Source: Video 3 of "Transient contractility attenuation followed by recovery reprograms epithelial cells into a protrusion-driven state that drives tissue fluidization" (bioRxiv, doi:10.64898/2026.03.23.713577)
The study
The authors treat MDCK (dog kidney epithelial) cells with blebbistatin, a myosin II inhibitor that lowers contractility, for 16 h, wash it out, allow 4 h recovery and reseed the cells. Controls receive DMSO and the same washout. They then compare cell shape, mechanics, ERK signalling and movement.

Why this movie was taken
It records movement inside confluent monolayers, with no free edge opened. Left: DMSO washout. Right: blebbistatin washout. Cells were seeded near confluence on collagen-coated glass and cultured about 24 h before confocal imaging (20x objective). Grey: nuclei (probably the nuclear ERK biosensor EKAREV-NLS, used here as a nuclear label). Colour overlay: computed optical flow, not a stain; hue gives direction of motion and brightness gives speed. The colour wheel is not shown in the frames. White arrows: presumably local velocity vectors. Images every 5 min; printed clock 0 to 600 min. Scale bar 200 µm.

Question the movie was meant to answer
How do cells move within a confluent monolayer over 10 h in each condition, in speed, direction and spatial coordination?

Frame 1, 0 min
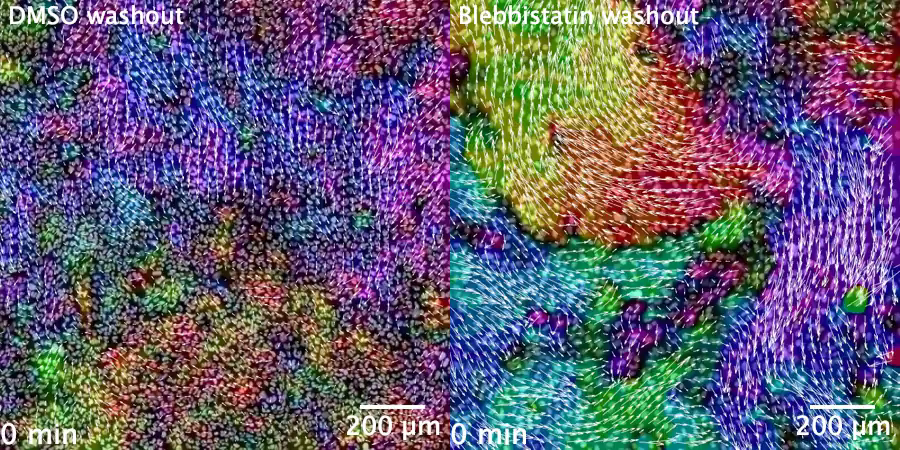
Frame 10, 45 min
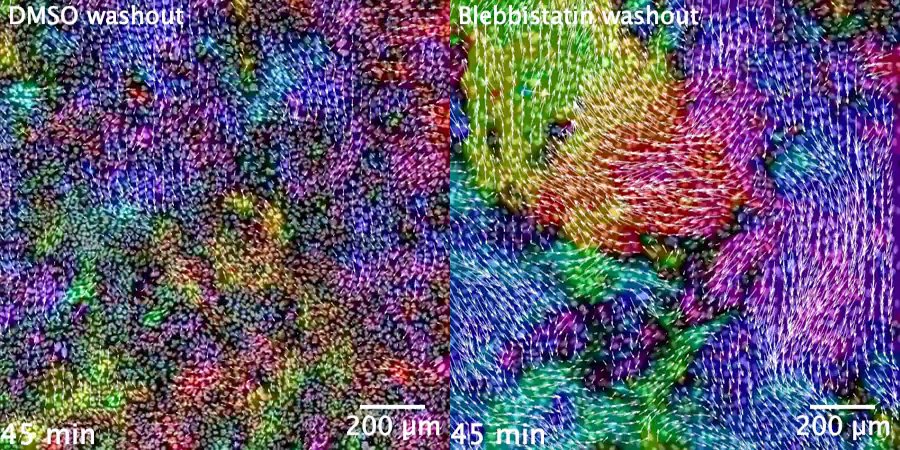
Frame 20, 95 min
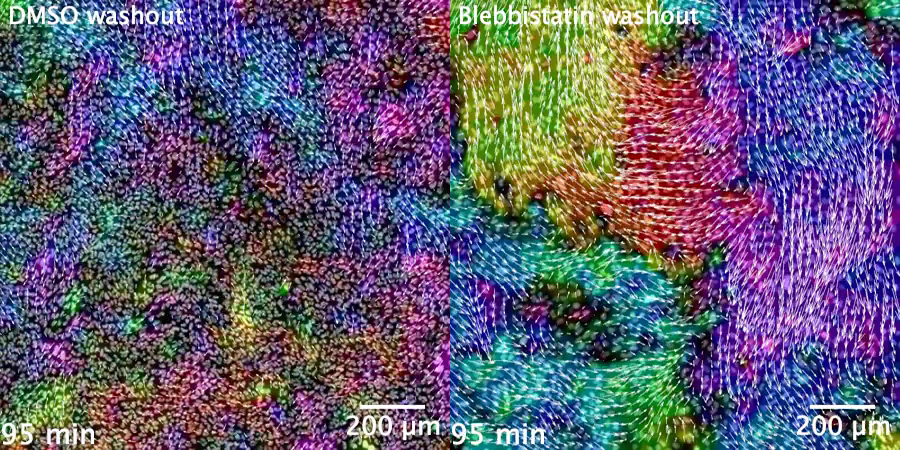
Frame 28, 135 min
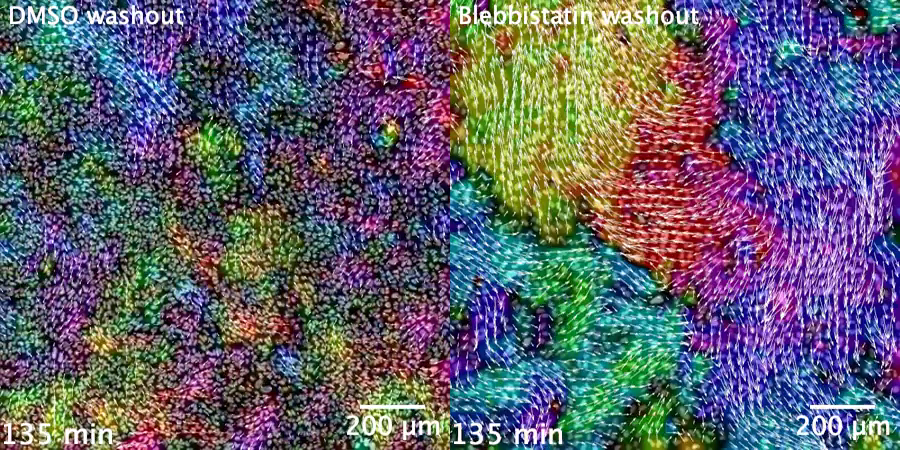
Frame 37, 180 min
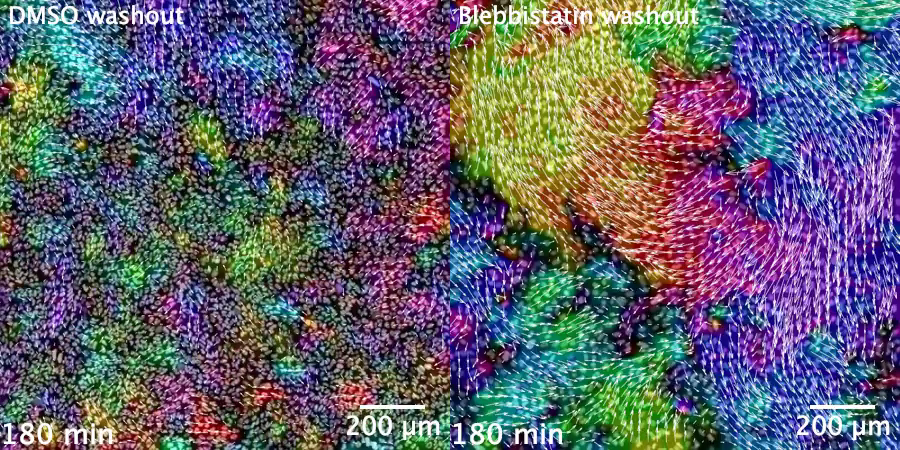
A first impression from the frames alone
The whole stream is displaced backwards, against the movement of its own cells. The notes describe backward growth only for the tongue, but the entire stream seems to do it. At 0 min the stream reaches the top of the field and ends about two-thirds of the way down. By 530-600 min its core lies several hundred micrometres lower, and its former leading part has become mixed, slow or differently directed. Its cells move upward or up-left throughout, by the notes' reading of the arrows. The stream is therefore not a fixed raft of cells: it loses members at its front and recruits at its rear and lower margin. That suggests a recruitment wave in polarity at tissue scale, lasting hours. In migrating MDCK sheets, ERK and velocity waves are known to travel against cell movement; a link to them here is inference, and without a free edge there is no obvious leader.

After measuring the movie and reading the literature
Cell streams spread backwards, against their own cells
In the two largest movies of edge-free kidney-cell sheets recovering from a contractility inhibitor, regions of cells sharing a heading tend to shift upstream, against their own cells' movement, as cells behind turn and join; the cause is untested.

A stream of cells in a sheet may be a raft that carries its members along, or a pattern that cells join and leave. Three tests it needs could not be made here: tracking cells inside this very stream without arrows, more replicates, and MEK inhibition. Two results also limit the claim. The stream stands still for its first 200 minutes, and control sheets also show backward travel when speed is included.

Direction came first. The paper's colour wheel makes yellow mean down, so the stream would simply move with its cells. Nuclei under the arrows move up in the yellow region. The wheel fits Video 1 but is reversed in Video 3; the arrows are right.

After 200 minutes the stream does shift against its cells. Its centroid falls about 400 um over the movie and its lower edge advances from 609 to about 1,050 um, while its cells move up and left at about 0.4 um/min. Recruits lie behind the centroid in 84% of cases, and had been moving right or down. Loss mainly at the front fails: only 34% is ahead. Early members mostly stay, 314 of 342 after three hours.

One stream cut by the field edge proves little, so I measured the signed speed of the heading pattern along cell headings. It is -0.28 um/min in Video 3 and -0.30 in Video 4, an independent field; control headings are near zero, and synthetic patterns gave the right signs. Seven of eight quadrants and 22 of 28 quadrant-by-time blocks are negative, against 13 of 28 in controls; one Video 4 quadrant is clearly forward. Drift removal and degradation to control speed leave the effect. Video 6 agrees before drug only, and Video 7 cannot tell. An earlier method disagreed in part but failed time reversal.

The cause is untested. Tracked nuclei in Video 4 turn towards neighbours ahead rather than behind, but fewer than half could be followed, controls lean the same way, and a fixed pattern gives some of this bias. Stretch at the margin and ERK gain no support.

The figures showing this experiment do not plot domain travel; the text says only that domains emerge, reorganise and dissipate. One simulated run has the opposite sign. Backward waves from a free edge in MDCK, with followers polarising after being pulled, are established. What remains is a new setting: no edge, two dimensions, and headings that travel upstream.

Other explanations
1. Reversed arrows or colour key: key reversed, arrows confirmed by nuclei; rejected, 0.03. Time-reversed playback would flip both velocities, leaving them opposed.
2. Stage drift: mean flow 0.02, 0.05 px/frame; effect stays after subtraction; 0.03.
3. Field edge, or wandering of one or a few eddies: two fields, few independent domains. 7 of 8 quadrants agree and leave-one-quadrant-out values run -0.18 to -0.46, but this cannot be closed without replicates; 0.25.
4. Domain carried by its cells: opposite sign; rejected for the stream after 200 min.
5. Ordinary backward velocity waves, as in untreated MDCK: full-velocity patterns go backwards in DWO too. Then BWO is a longer-lived, heading-bearing version of the known thing; 0.4, compatible with the best explanation.
6. Stretch at the recruiting margin: recruit sites are no more divergent (0.014 per h) than unchanged margin (0.036) or lost sites (0.065); not supported in simple form, 0.15.
7. ERK wave as driver: Video 4 BWO ERK hue correlates 0.24 with speed, -0.05 with divergence, -0.11 with later turning. Fig. S4B puts the BWO ERK-speed peak at or slightly before zero lag, i.e. ERK does not lead speed. No support, not excluded; MEK inhibition test cannot be run here.

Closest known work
Nearest opened: PMC5990758 (Tlili 2018, passages): velocity waves in MDCK strips travel backwards from a free front; a front cell pulls its follower, which polarises after a delay; CK666 damps or removes the waves. Same: transfer rearward, against motion. What is left as new: no free edge, two dimensions, and domains of heading rather than periodic speed changes.
PMC6131553 (Lång 2018, passages opened): confluent keratinocytes without wounds move coherently over millimetres; the passages read report no upstream domain travel.
Abstract only, not opened: PMC4109844 (waves of directionality), PMC7235313 (Potts model of a polarisation wave from a leading edge); PMC12377714 (front-to-rear EGFR-Ras-ERK), PMC7935486 (retrograde ERK waves in cochlea). As far as read, the backward or front-to-rear waves have an edge, tip or imposed direction.

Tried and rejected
Direction from the colour wheel (reversed here). Space-time correlation along heading: passed synthetic controls but failed time reversal and gave a forward value inside the stream; replaced by a time-symmetric regression, chosen after that failure. Nuclear counts and spectra as a clock for Video 3: contaminated by arrows. Video 7: flow not trusted. BWO-specificity of backward travel in full velocity: failed. ERK cannot be read in Video 3.

